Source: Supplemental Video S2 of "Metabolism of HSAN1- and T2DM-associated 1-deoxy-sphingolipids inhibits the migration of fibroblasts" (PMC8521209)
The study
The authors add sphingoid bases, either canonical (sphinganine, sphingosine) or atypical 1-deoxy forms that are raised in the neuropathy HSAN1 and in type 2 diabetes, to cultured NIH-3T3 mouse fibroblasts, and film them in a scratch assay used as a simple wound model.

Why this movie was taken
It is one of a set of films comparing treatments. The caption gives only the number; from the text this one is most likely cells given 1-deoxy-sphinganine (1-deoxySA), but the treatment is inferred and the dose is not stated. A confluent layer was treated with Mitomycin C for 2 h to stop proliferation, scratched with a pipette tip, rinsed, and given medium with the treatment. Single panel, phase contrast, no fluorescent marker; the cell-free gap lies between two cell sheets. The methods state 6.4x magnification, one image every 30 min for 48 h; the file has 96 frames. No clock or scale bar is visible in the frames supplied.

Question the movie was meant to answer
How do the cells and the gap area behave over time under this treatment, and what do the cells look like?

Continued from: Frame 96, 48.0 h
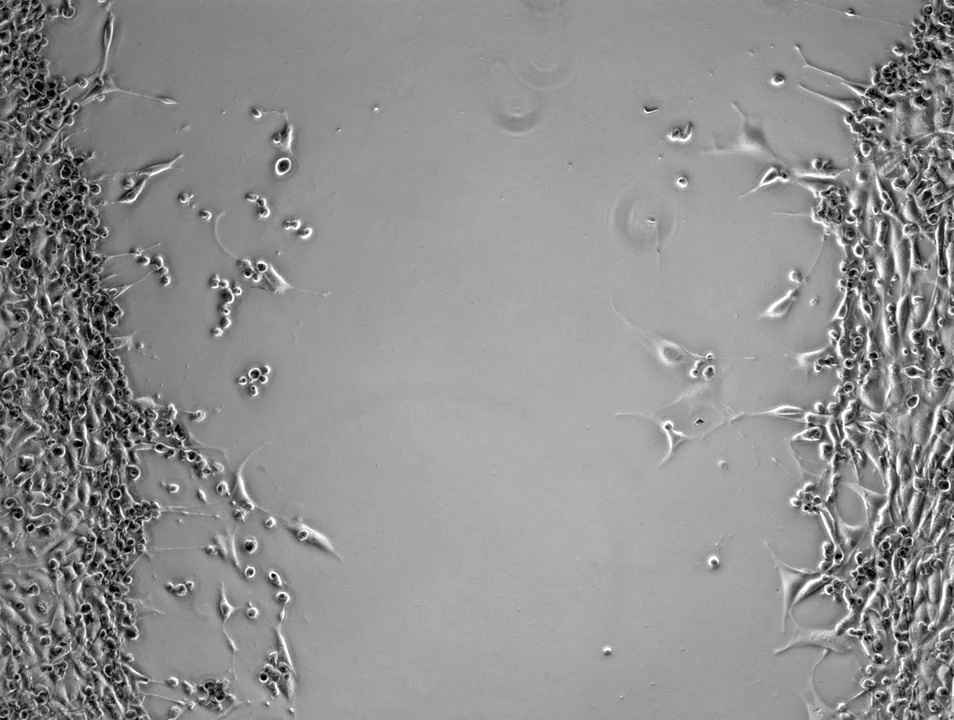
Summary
NIH-3T3 fibroblasts close a scratch by balancing actin-driven protrusion and adhesion at the front against myosin contraction at the rear. Here that balance appears to shift toward contraction and adhesion loss. After scratching, the torn ridge consolidated; from about 1 h, marginal cells extended lamellae, forming a short fringe by 6.6 h. Separate leaders drew ahead by 12.6 h, and rounded cells first clustered behind the cleaner margin from about 9.6 h.

By 24.3 h the torn margin had its broadest fringe and single cells had crossed into the gap, but leaders were already rounding and refractile cells studded both sheets. Between 25 and 38 h tethers thinned and broke, leaving islands and retraction fibers. From 38 to 48 h some survivors spread broad lamellae again while others collapsed. Motility therefore persisted in individual cells, while collective advance failed. With Mitomycin C present, migration and spreading were the main means of closure.

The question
The movie answers the descriptive question clearly and, with its companion films, the treatment question better than alone. The cell-free share of the field fell from about 68% after the scratch to 62% at 12.6 h and 55% at 24-27 h, chiefly at the torn margin, then rose to about 59% at 48.0 h; islands count as covered in these figures. In the companion film that closes best, whose treatment is not labelled but is probably the control, the share fell about equally by 12.6 h and then kept falling, from about 75% to 37%, and its sheets stayed mostly spread. Early migration here was therefore not clearly slower; failure came when the fringe rounded and broke up. Cells change from flat and confluent at 0 h to pointed leaders at 12.6 h, then to a mixture of spheres, thin spindles and a few broadly spread cells. This fits impaired adhesion and actin under 1-deoxySA, which also slows scratch closure by C2C12 myoblasts (PMC8739520). If that companion is the control, Mitomycin C alone is unlikely to be the cause, but the treatments are inferred and each is seen in one field.

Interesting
1. The sheets end behind parts of their original scratch line, especially near the top of both margins at 48.0 h, while debris on the substrate has not shifted. Sheet contraction or cell loss could cause this. I am confident of the recession, less of the cause. Traction force microscopy with ROCK or myosin inhibition, plus nuclear counts, would separate them.

2. Rounding appears hours after treatment and spares some neighbours. Cells may need time to accumulate the lipid or convert it to 1-deoxyceramides, or may differ in sensitivity; in SH-SY5Y cells, 1-deoxySA toxicity needs very-long-chain ceramide synthesis (PMC12710655). For these fibroblasts this is speculative. Fumonisin B1, lipidomics over time and a labelled Mitomycin C-only control would test it.

3. Some rounded cells stay attached for many hours, one from about 19.2 h to the end, whereas others regain processes. Rounding may include both reversible adhesion loss and death; in two companion films, sheets that were heavily rounded at 12.6 h later advanced. I am fairly sure the fates differ. Annexin V and propidium iodide imaging, paxillin-GFP and washout would distinguish them.

